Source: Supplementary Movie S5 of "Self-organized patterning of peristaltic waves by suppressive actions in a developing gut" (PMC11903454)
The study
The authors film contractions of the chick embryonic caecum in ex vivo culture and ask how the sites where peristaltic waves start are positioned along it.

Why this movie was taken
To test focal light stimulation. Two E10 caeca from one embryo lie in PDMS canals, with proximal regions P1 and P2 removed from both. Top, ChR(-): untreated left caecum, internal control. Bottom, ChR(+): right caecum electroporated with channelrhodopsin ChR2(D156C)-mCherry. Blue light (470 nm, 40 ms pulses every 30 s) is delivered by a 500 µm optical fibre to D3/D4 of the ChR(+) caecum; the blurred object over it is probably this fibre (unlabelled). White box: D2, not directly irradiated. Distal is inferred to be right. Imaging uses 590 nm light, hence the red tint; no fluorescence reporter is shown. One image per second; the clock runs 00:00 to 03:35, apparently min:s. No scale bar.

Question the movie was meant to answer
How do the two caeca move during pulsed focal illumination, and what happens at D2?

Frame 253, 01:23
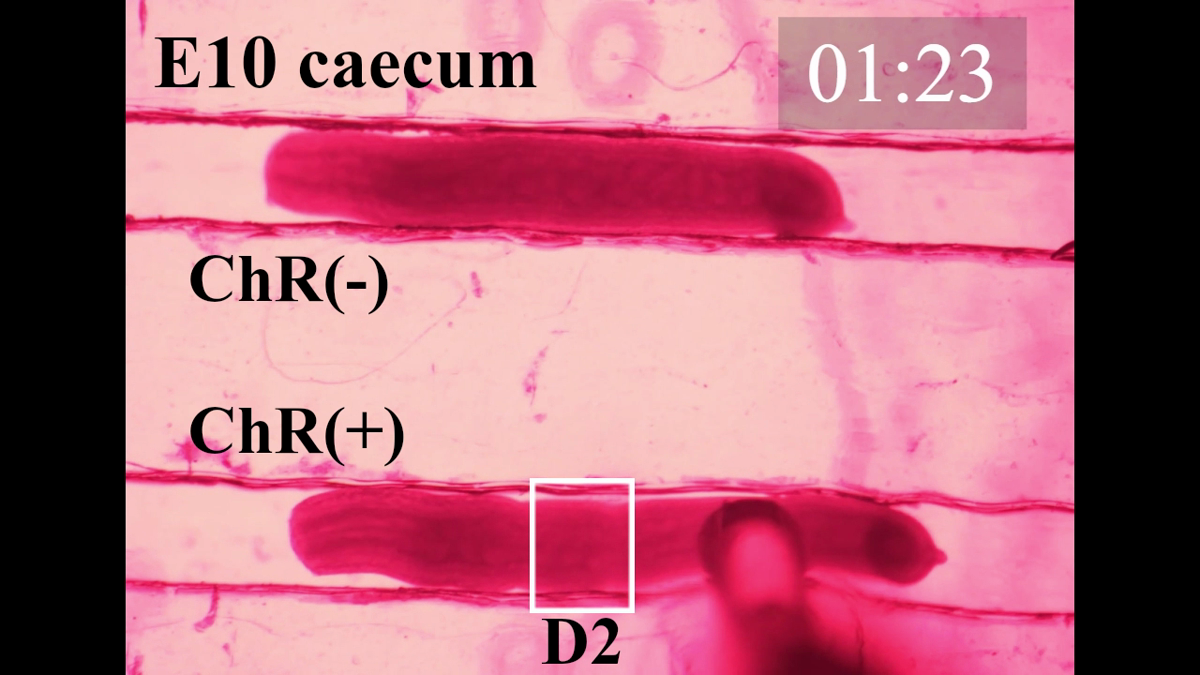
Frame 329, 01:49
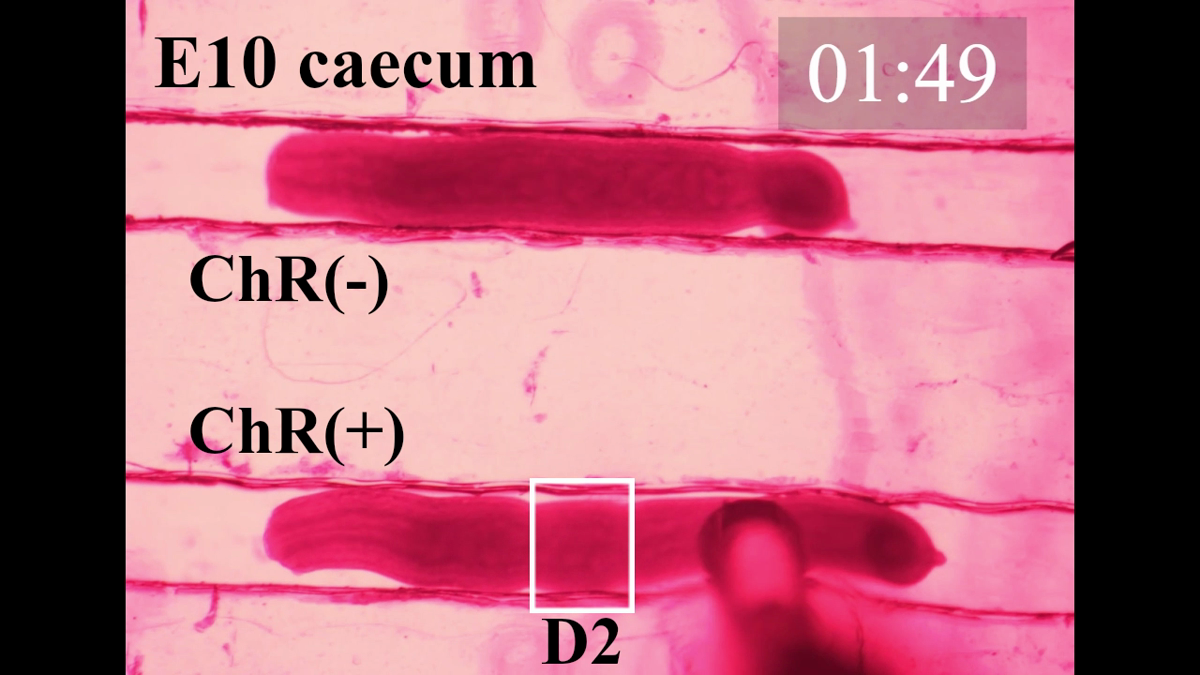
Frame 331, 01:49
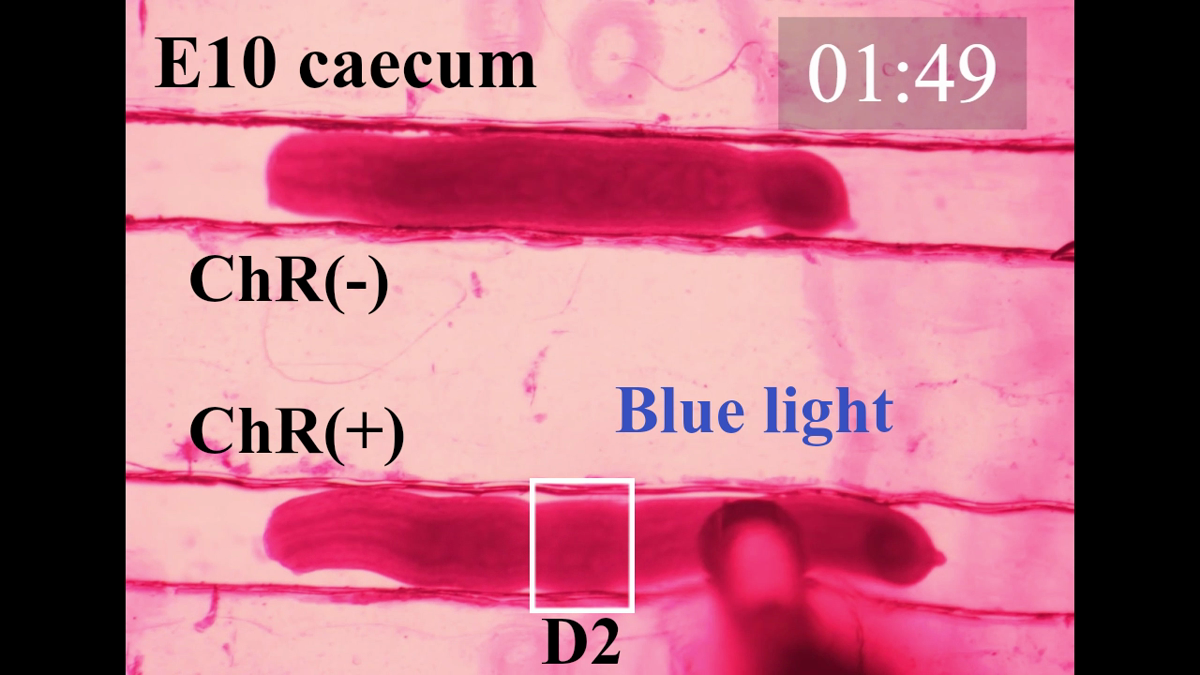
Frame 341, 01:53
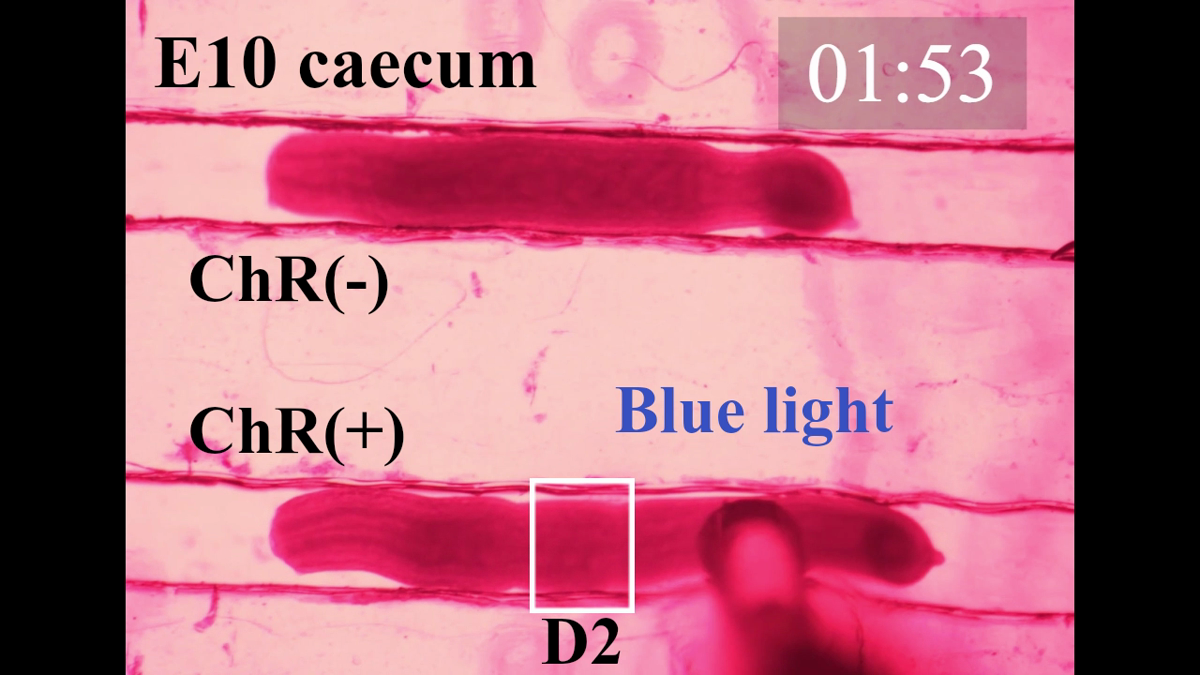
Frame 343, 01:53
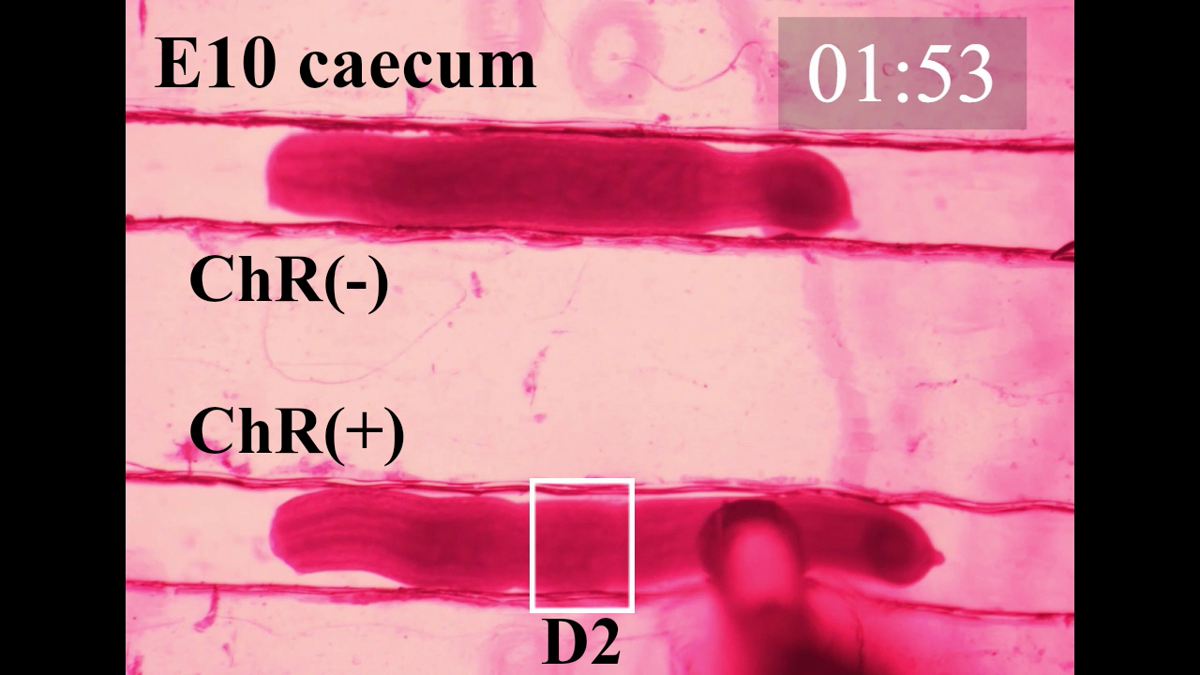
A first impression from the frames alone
Three of the control's four wave starts fall 11–13 s after a light pulse, close to the ChR(+) phase. The control carries no channel, yet its starts at about 01:31, 02:33 and 03:02 follow the pulses at about 01:20, 02:20 and 02:50 by about 11, 13 and 12 s. The ChR(+) contractions beside the fibre follow the same pulses by about 14–16 s. The fourth control start (cut end, about 02:28) is about 8 s after a pulse. Chance is quite possible: the sample is tiny, the control does not answer the first two pulses, and both tubes may have natural periods near 30 s. Other explanations are scattered blue light or heat acting without ChR2, or mechanical or fluid coupling between neighbouring canals. Coupling from ChR(+) contractions is less likely, because the control starts seem to come 2–4 s before them. The earlier notes treated these starts as unrelated to the pulses and did not test their phase. If real, this would weaken the internal control.

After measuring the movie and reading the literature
Unlit gut's timing probably matches light by chance
In one short film an untreated chick caecum made four contraction starts, all 6 to 11 seconds after light pulses aimed at its light-sensitive partner, but four of the seven pulses drew no start and the events are few and linked, so chance is the likeliest reading though it is not proved.

The tests that would decide this (the same pair with the light off, a pulse period away from 30 s, a long recording) cannot be run from these files. What follows is one control caecum, four starts and seven pulses.

The question is whether an untreated caecum, filmed beside a channelrhodopsin partner, takes its timing from light meant only for the partner.

Kymographs make the events clear. The ChR(+) caecum contracts beside the fibre 11-13 s after 7 of 7 pulses. The ChR(-) caecum is still for 86 s. A dent forms at its tip (86.5 s) and a wave reaches the cut end by about 135 s. The cut end fires at 146 s, mid-length at 151 s, and a nearby site at 179.5 s. These 4 of 4 starts follow pulses by 6.2, 6.0, 11.3 and 9.6 s. The alignment is seen; the quoted 11-13 s is a little late, and the fourth start belongs with the rest.

The cause is untested. If the four were independent, p=0.03; without the cut end, 0.08; timing the tip by departure, 0.52. They look linked: mid-length tissue fires again 30 s after the first wave passes, and the cut end about 10 s after it arrives. A model with such links gives p of 0.22-0.28 if the natural interval is close to 30 s, but 0.06-0.08 for longer intervals, so linkage weakens the clustering without abolishing it. Four of seven pulses draw no new start, though tissue may have been refractory at one and the film ends soon after another.

Unlit caeca also go silent and then show gaps of 22-32 s. Against my reading, 0 of 17 unlit runs of four starts were as tight at 29.85 s.

The source paper does not discuss control phase, and its Fig. 4C kymograph omits the control. Controls beside lit partners made about 58-77 waves/h, near the 61-68/h of unlit controls, while lit ChR(+) caeca made about 88-120/h (n=4 pairs; by eye). This argues against steady one-to-one driving, not against an occasional phase bias. The nearest known result is from the same group: no added waves in irradiated, channel-free hindguts, n=6. Blue light relaxes mouse colon.

Fluid coupling is disfavoured because 4 of 4 control starts come before the ChR(+) contraction of that cycle. My search for small control movements was too insensitive to count.

Conclusion: a seen alignment of few, linked events, most probably coincidence (about 80%).

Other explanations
1. Scattered blue light or heat acting without ChR2 (about 8%). For: 4 of 4 starts follow a pulse by 6-11 s. Against: 4 of 7 pulses unanswered; scattered sites; in mouse colon blue light relaxes rather than contracts, with minutes of light and added retinal (PMC8716924); the same group saw no added waves in irradiated mCherry hindguts, n=6 (PMC10245550). Stray light was not measured anywhere.
2. Mechanical or fluid coupling from the ChR(+) caecum or canals (about 4%). For: tapping evokes contractions in this tissue (source paper). Against: 4 of 4 control starts precede the fibre-side ChR(+) contraction of that cycle by 1-7 s (they follow the previous one by about 23-29 s, so a long delay is not excluded). No pulse-period motion found in the quiet phase, but that test is weak.
3. Leaky ChR2 expression in the left caecum (about 3%). Untested: the movie has no fluorescence. Against: mCherry is on the right in Fig. 4B; most pulses unanswered.
4. Measurement artefact such as splice, focus or onset definition (about 5%). The contractions are plain in frames, and tiny whole-tube steps near 26, 52, 76 and 102 s (about 25 s apart) are far smaller. But the tip start moves by up to 18 s with definition, which removes the clustering (p=0.52).

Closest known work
PMC11903454 (source, opened): same preparation; reports rates, not control phase; its rates argue against steady one-to-one driving.
PMC10245550 (nearest known; passages read): same LED and ChR2(D156C) in chick hindgut; irradiated mCherry-only guts made no extra waves (n=6). Differs: E12 hindgut, fibre directly on the control tissue, 1-min trains, no phase test.
PMC8716924 (passages read): blue light relaxes mouse colon via OPN3. Differs: relaxation, mouse, long light, added retinal.
PMC12373395 (passages read): chick gut organoids synchronise after 72 h through cell contacts in channels. Differs: needs contact; these caeca are separate.
PMC8874353, PMC5319669 (search abstracts only): wave maps and motility in chick embryonic gut.
No paper on phase locking of a ChR2-free control gut to light, or of two separate gut tubes, turned up in five searches. What is left as new is only an unproved timing coincidence in one control.

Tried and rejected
Looked for pulse flashes in fibre, background and control regions: no clear flash in any. Looked for sub-threshold control or wall motion at the pulse period: none, but the test barely found the ChR(+) rhythm, so it is not used as evidence. Automatic peak finding in Video3 missed many peaks (visible in the plot), so its intervals are not used. A first run on Videos 1-2 failed for memory and was redone. Video4 (tapping) has no relevant pair.

